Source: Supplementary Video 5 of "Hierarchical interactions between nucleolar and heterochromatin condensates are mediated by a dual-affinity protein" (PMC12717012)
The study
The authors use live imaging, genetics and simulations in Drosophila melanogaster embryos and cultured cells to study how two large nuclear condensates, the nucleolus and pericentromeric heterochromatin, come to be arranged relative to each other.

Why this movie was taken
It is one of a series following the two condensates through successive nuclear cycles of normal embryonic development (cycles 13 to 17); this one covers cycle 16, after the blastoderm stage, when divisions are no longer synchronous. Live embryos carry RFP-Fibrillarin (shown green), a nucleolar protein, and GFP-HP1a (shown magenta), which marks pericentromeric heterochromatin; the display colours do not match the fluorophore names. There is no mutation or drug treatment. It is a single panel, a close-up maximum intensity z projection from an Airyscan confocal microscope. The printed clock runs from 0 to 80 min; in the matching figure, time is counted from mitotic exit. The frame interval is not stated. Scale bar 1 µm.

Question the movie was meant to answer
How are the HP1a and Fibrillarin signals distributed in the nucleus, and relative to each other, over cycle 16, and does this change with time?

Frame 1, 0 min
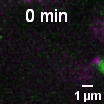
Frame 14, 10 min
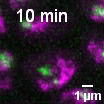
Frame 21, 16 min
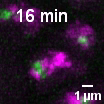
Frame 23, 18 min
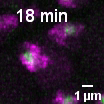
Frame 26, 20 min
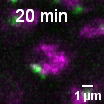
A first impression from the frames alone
The main nucleolar body first appears separated from heterochromatin and gains broad contact only minutes later. Seen: at 8-10 min the largest Fibrillarin body lies on the nucleoplasmic side of the crescent with a gap to its main HP1a mass, while smaller foci touch or overlap HP1a. By 12-14 min the foci have become nearly one body and the gap has closed. Established: rDNA lies within pericentromeric heterochromatin. Inference: the rDNA may loop out of the HP1a domain as Pol I restarts, and contact is then rebuilt by coalescence or surface affinity. Side-by-side docking would then be acquired rather than inherited from the template.

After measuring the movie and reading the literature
New nucleolus looks briefly apart from heterochromatin
In one fly embryo nucleus the newly formed nucleolus looks set off from the brightest heterochromatin for one or two 2-minute images, but its marker first appeared touching a heterochromatin patch, a faint heterochromatin strand still reaches it, and comparison nuclei do not show the gap.

After division the nucleolus re-forms on ribosomal genes that lie within pericentromeric heterochromatin. The first reader saw the main nucleolar body appear apart from heterochromatin and dock minutes later, and proposed that the genes loop out and contact is then rebuilt. The tests this needs (an rDNA label, 3D, Pol I inhibition, more nuclei) cannot be run on these movies.

What is seen concerns one nucleus and five distinct images, 2 min apart. Fibrillarin does not first appear apart: at 6 min its first streak overlaps a dim HP1a lobe. At 8 min the body abuts that lobe and is apart only from the main crescent. At 10 min it is also clear of all bright HP1a. From 12 min it touches HP1a at every cutoff. So broad contact does increase.

The gap is weak evidence of detachment. It vanishes at HP1a cutoffs of 60-90, and its half-maximum size is 5.4 px or 1.0 px depending on analysis settings (11 px is 1 µm). A faint HP1a bridge joins body and crescent at about two and a half times nucleoplasm level. It is not Fibrillarin bleed-through, because HP1a is higher there while Fibrillarin is lower, but it could be HP1a from another plane. Fibrillarin also marks only the inner nucleolus; the unlabelled outer layer could fill part of the gap.

The sequence repeats in none of four other movies. With identical settings, the cycle 15 nucleus shows no gap at 7 of 7 times, and the cycle 17 nucleus none at 6 of 7, the exception being the strictest cutoff at first appearance. Fig. 1b(iv) prints another cycle-16 nucleus with Fibrillarin at an HP1a tip at 4 min. Cycle 14 does separate early, 5 of 18 bodies touching at about 7 min and 18 of 20 at 17 min, though HP1a is still condensing then. Cycle 13 could not be measured.

The likeliest account, inferred, is the authors' extended conformation: heterochromatin lines the nuclear edge and stays tied to the nucleolus at one end, and contact broadens later. Looping-out remains untested and has nothing specific in its favour.

The broad idea is in print. The paper states initial separation for cycles 13-14, and its preprint describes separate foci that grow and fuse in every later interphase. The paper's occupancy plot begins at 15 min, so this window is not quantified. Only the touch-gap-contact order in one nucleus is unreported; I give it 6%.

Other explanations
1. Independent nucleation of Fib and HP1a followed by coalescence, as the authors write; 15%. For: 10-min gap; multiple foci; cycle 14 counts. Against: overlap at 6 min; contact in cycle 15/17 nuclei.
2. Threshold, display or projection effect; 10% as sole cause, certainly contributory. For: gap 0 at cutoffs 60-90; half-maximum gap varies from 1.0 to 5.4 px with analysis settings. Against: with identical settings the cycle 15 nucleus never shows a gap.
3. Missing layer: Fib marks only the inner nucleolus and the unlabelled granular component lies between Fib and HP1a (ED Fig. 1a-d), so a Fib-HP1a gap need not be a nucleolus-heterochromatin gap; 7%. For: layering shown there in S2R+ and late embryos. Against: gap is absent at 12-14 min when the body is larger; GC assembly time unknown here.
4. rDNA looping out as Pol I restarts, contact then rebuilt (first reader); 3%. For: order 6-10-12 min is compatible. Against: no rDNA or Pol I signal; 1 nucleus; 0 of 4 other movies repeat it. ActD raises HP1a occupancy in S2R+ cells, but that is interphase and another process.

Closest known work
PMC10571612 (preprint of this work; opened) is nearest: as in cycles 13-14, 'in each post-blastoderm interphase (cycle 15 onwards)' HP1a and Fib 'nucleate into separate foci that grow and fuse to form the extended intermediate'. Same: separate foci, then association, with cycle 16 included. Differs: no per-nucleus timing, no contact before the gap. Left as new: only the touch-gap-contact order in 1 nucleus. Note my cycle 15/17 nuclei do not visibly show separate nucleation.
PMC12717012 (source; opened): separation stated for cycles 13-14; rDNA tether; Pit as dual-affinity link.
PMC13419420 (C. elegans heterochromatin position and nucleolar timing; search abstract only, not opened) and PMC13144362 (Ki-67 at the chromatin-nucleolus interface; abstract only): related themes, different questions.

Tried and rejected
Bleed-through as the source of the 10-min bridge: rejected, HP1a is higher where Fib is lower. One fixed HP1a cutoff: rejected, the gap depends on it. Cycle 13 contact counts: rejected, cutoff catches diffuse HP1a (shell 0.44-0.85). Cycle 14 counts use an absolute HP1a floor and are only indicative. Automatic large-gap hits in cycle 17 (frames 16, 28; 10.6 and 6.4 px) belong to objects at the edge or near the clock or a side nucleus and were not used; I did not trace each. Literature searches on loop-out and post-mitotic re-docking found no closer match.

